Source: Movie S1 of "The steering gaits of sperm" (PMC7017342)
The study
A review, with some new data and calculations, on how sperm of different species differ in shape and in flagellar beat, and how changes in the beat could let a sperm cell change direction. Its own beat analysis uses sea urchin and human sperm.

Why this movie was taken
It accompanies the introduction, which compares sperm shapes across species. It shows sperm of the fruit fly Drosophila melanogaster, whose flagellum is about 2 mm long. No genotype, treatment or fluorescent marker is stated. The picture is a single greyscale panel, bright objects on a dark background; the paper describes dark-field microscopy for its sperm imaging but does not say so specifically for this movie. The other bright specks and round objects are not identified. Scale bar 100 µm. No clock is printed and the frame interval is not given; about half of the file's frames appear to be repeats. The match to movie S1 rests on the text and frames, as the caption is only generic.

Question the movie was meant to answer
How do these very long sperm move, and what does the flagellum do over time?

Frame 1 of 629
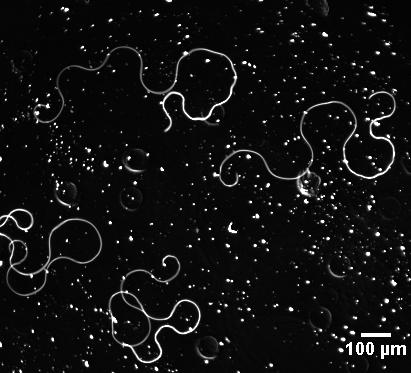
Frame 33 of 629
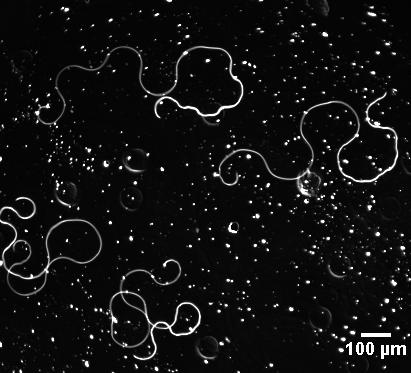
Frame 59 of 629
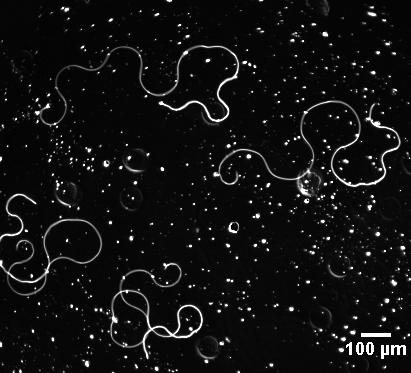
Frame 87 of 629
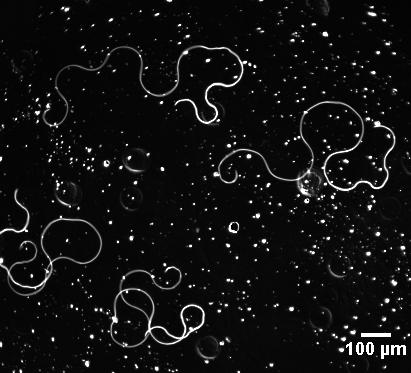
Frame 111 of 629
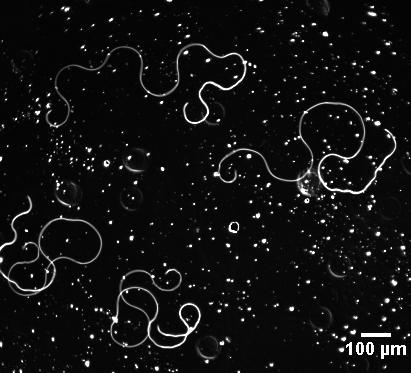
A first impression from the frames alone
The 'quiet' stretch is steadily folded up: arc height nearly doubles. On the sheets the dim arc rises and the trough next to it sinks, with arc-to-trough height growing steadily (roughly 95 µm at frame 1, 120 at 252, 150 at 485, 180 at 629; rough readings). Their horizontal spacing shrinks a little. The notes recorded a shift of the arc, not growth of its amplitude. The uppermost sperm's dim crest-to-trough height grows too, by about a quarter. A passive filament pushed from one end by bright-end waves, with drag or contact holding the other, would fold like this. That could explain beating without progress: thrust is spent folding the cell's own quiet half. A slow active bend that gains amplitude would look similar.

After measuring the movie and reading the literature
Quiet half of fly sperm slowly folds up
In the two giant fly sperm traced, the dim half slowly folds as its wide arcs turn further; in two of three arcs this is mostly because the arc grows longer, but in the arc first reported it is mostly because the arc tightens slightly, and whether pushing or the cell's own motors does it is untested.

A fruit fly sperm is nearly as long as the fly. Here one end beats with bright, quick waves while the other lies in wide, dim arcs. The first reader saw a dim stretch fold up and suggested that the beating end crumples it like a pushed thread. The decisive test, stopping the bright half, cannot be run on a movie, so the cause is untested.

The folding is real. In the right-hand sperm the arc-to-trough height rises steadily from 95 to 180 µm. Drift is under 2 px per axis and no stored frames repeat. Along a fixed piece of flagellum, 17-600 µm from the dim tip, end-to-end distance falls from 262 to 198 µm. The uppermost sperm folds too over 300-680 µm, though not over its longer 150-680 µm piece.

Height exaggerates the change, because it depends on orientation. Reconstructions show that modest shifts, rotation and an 8-14% curvature gain can each supply much of it, and several mixtures reach 180 µm.

What changes within the arcs differs between cells. Turn increases in 3 of 3 traced lobes. In the two lobes of the uppermost sperm, lengthening accounts for about two thirds to four fifths of that gain. In the right-hand sperm, the one reported, it accounts for only 38%, and a curvature rise of 11-16% for the rest. This goes against a pure lengthening account and partly favours the first reader.

Other signs are less friendly to pushing. Two of three lobes have flat curvature, and the right-hand one grows flatter rather than peaked. The free dim tip is the tightest part in 2 of 2 traced cells, and in one its bend reverses between frames 463 and 505. A straight passive thread should not do this, but release from the glass could explain the quick phase. Four of five inflections move towards the tip; one moves away.

My best guess is slow bending by the flagellum itself, at 45%, with passive compression at 30%. Two cells were traced; circle fits in two more show arcs of similar size (4 of 4 cells, radius 57-80 µm) but do not test lengthening. There is no clock, and the view is a flat projection.

The source paper says only that the motility is complex; Figure 1c shows similar arcs, unmeasured. The nearest paper opened describes a constant-curvature bend with fast vibration in drug-treated ascidian sperm. What is new is a small measured case in Drosophila, of a known kind.

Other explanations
Passive compression by the bright end (about 30% as main cause; it may contribute in any case). For: the fixed-contour chord shortens, B's curvature rises 11-16%, A's short lobe tightens, B's flank moves towards the dim part. Against: A's main lobe folds with little or no tightening; B's profile becomes flatter (mid/quarter 1.10 to 1.01) rather than peaked; dim tips are tightest and not anchored, moving about 65 µm (B) and 87 µm (A) against 7-8 µm of drift.
Built-in curvature rearranged passively by drag and bright-end torque (about 20%). For: similar radius in 4 of 4 cells. Against: inflections travel relative to the tip; A's tip reverses sign.
Rotation or tilt out of the plane alone (about 5%). For: the limb turns 41 deg and raises the height. Against: turn and fixed-contour chord change.
Adhesion and release at A's tip could cause its quick reversal; a check does not exclude it.
Drift or spliced/repeated frames: excluded at this size.

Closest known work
Nearest opened: PMC10061002 (keyword passages): Ciona sperm at high calcium with a calaxin inhibitor hold a principal bend at constant curvature while a fast vibration continues. Same: a large, long-lived bend alongside fast movement. Differs: short ascidian sperm, drug-treated, bend at the base and not moving. Left as new: slow change in length and curvature of large bends in the dim half of Drosophila sperm.
PMC10063217 (keyword passages): model switching active moment at a curvature threshold; human sperm theory.
PMC3098850 (keyword passages): Drosophila sperm swim backwards in the female tract; no curvature analysis in the passages seen.
PMC10786823 (keyword passages): tail beat about 12-13 Hz; no slow-bend analysis seen.
PMC10847118 and PMC6367277: nothing relevant in the passages seen.
Not opened: PMC4924999 (Chlamydomonas curvature control). Older insect-sperm work is largely outside this corpus, so absence is weak evidence.

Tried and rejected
My own stronger reading, that arcs of fixed tightness merely lengthen in all four cells, was rejected: in B lengthening is only 38% of the gain in turn, and the C and D coverage values are unreliable on the overlays.
Automatic trackers failed in checks (shrinking ends, an error, capture of specks and the round body), so tips were marked by eye. Some B traces (127, 505, 589) and the inner end of A in 421-589 have glitches; trends were also run without them. Peak curvatures were dropped for fits and medians. An affine-stretch control (height x1.9) raised 95th-percentile curvature only from 18.3 to 22.5 /mm, so a modest curvature gain does not refute amplitude growth. A first reconstruction gave 116 µm for inflection shift alone; the tangent-anchored one gives 126. The brightness profile was uninformative.

